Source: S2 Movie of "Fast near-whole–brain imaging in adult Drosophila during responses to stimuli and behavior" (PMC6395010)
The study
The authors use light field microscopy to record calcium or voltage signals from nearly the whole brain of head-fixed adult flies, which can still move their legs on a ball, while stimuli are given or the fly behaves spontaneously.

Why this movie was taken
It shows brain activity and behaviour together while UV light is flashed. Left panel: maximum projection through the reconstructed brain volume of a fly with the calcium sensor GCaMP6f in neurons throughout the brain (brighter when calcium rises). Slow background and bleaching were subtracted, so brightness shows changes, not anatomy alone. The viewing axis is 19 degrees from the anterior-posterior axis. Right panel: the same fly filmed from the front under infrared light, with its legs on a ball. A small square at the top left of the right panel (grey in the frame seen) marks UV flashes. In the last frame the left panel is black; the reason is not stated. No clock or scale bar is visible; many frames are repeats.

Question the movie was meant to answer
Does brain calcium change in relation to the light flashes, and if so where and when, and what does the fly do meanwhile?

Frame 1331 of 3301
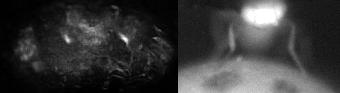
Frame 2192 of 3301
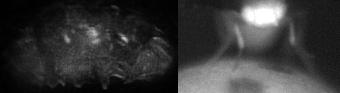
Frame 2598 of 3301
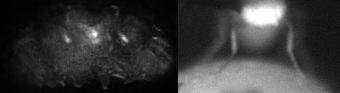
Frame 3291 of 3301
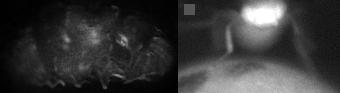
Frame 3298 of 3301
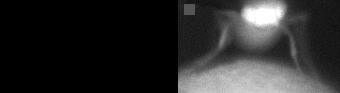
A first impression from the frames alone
Midline neuropil stays active after the rest of the central brain has quietened. After the last four visible light offsets, diffuse central GCaMP6f and the lower-midline spots fade first. The upper midline patch outlasts them by roughly 25 to 35 frames by my notes, and it is the dominant central signal in frames 1790, 2598 and 3015. This delay is absent after the first two offsets, so it may have developed over repeated flash-and-walk cycles. Inference: this neuropil, possibly central complex, holds a motor, heading or arousal state for a while after stimulation and stopping. Sensor decay alone is a weaker explanation because neighbouring neuropil with the same sensor falls sooner, although a brighter signal can stay visible longer.

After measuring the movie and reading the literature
Fly brain's midline patch quietens last
In one fly, a bright midline patch, probably the ellipsoid body of the navigation centre, faded about 0.4 to 0.6 seconds later than the rest of the central brain after four of six light flashes, but the fly was still walking after those four, so the delay cannot be read as a memory of the flash, and it was not specific to the midline in three other movies.

Tests that came out against or could not be run come first. The delay is four events in one fly. It reaches p=0.007 for the four chosen offsets but p=0.15 for all six. In three other movies, aligned to walking stops, the midline is not specifically late: 56%, 29% and 17% of central tiles have as long a mean delay in S1, S3 and S5. No other movie has flashes, and registration, sparse drivers and voltage for this question were not available.

What is seen is real. After the last four complete flashes the upper midline patch takes 114, 120, 126 and 90 frames to fall to half, against 78, 60, 81 and 48 for the median of other central regions; after the first two it is no later than they are. Thresholds, baselines, a comparison with every central tile, brain shift and saturation do not remove it.

Its meaning is weaker than proposed. The flash pattern matches the fly in S13-S17 Figs at 100 frames per second (inference), so the excess is about 0.4-0.6 s. In leg motion and in the authors' walk marks, walking outlasts all four of these flashes by about 0.4-1.1 s; before the first offset the fly had already stopped. Measured from the leg stop, the patch half-decays 0, 30, 60 and 18 frames later, part of which the sensor would give. Realigned to five stops, its excess over tiles is 6-24 frames. Cycle number and walking are confounded, so development over cycles is not shown. Nor is it simply a hold: after the fifth offset the patch rises to a new peak, and its rise in that flash is late too. Walking is not sufficient either, since after the second offset the patch falls while the fly walks.

The patch is probably the ellipsoid body, perhaps with protocerebral bridge. S16C maps an ellipsoid body component onto this core in the same fly, and its trace has the late peak near 28.5 s that the movie shows at frame 2593; S17A adds the bridge. The signal is therefore already plotted, without comment on its timing in the passages and legends read. Fig 2, S5 and S9 show onset or behaviour maps only.

Different time constants of running-related activity across the fly brain are known, as is persistence in the compass circuit. What remains is one small instance. I favour activity that continues with walking (50%), with independent fluctuation close behind (35%). An acquired or post-stimulus state is unlikely (8%).

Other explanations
1. Independent fluctuation of the ellipsoid body (for example heading or turn-related) that was late in four cycles: 35%. For: p=0.15 over all offsets; large swings before the first flash; rise after offset 5; no specific repeat in 3 movies. Against: 4 of 4 in a row, p=0.007 (post hoc); 5 of 5 stops positive in this movie. Turning was not measured.
2. State held after stimulation or stopping, acquired over cycles (first reader): 8%. For: lag about 42 frames after 1537 against 0 in 751-1530. Against: cycle number is confounded with walking; late rise as well as late fall in flash 5; beyond the leg stop the patch outlasts by only 0-60 frames, partly sensor decay; S1 none.
3. Sensor, brightness, saturation or baseline subtraction: 6%. For: saturation 3% at offset 3; 15-30 s box-average subtraction and maximum projection mixing depths. Against: peak-normalised, two baselines, three thresholds; the same patch decays fast after offsets 1-2.
4. Brain motion: about 1%; shifts under 0.25 px at the four late offsets.

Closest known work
Nearest: PMC10495430 (opened at search terms). Same: regions and cells follow running with different time constants, seconds to a minute, spatially organised. Differs: nuclear GCaMP6s, single cells, no flashes; its dorso-posterior midline (bridge, fan-shaped body) has mostly SMALL time constants (under 4 s, which does not exclude a sub-second delay). Left as new: only a 0.4-0.6 s later decay of one ellipsoid-body-like patch after 4 of 6 flashes in one fly.
PMC10168698 (opened at search terms): same lab; most central-complex components activate at walk onset. No decay-after-stop analysis in the passages read.
PMC5440168 (opened at search terms): compass-circuit persistence, in model and cited data; a possible mechanism, untested here.
PMC5529380, PMC5306390 (not opened; abstracts): models of persistent heading activity.

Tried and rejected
Repeat in other movies with hand-picked regions looked positive in S5 and S3; with unbiased tiles it was not specific, so I dropped that claim.
Regression on light and leg motion: the patch is the worst-explained central region (R2 0.73) and prefers slow walk filters, as other regions also do; does not separate the models.
Residual map, minimum over last four offsets: strongest in right optic lobe, midline core next.
Motion, saturation, threshold and baseline: none removes the delay.
Numeric comparison with the plotted traces was not possible; agreement is by eye.

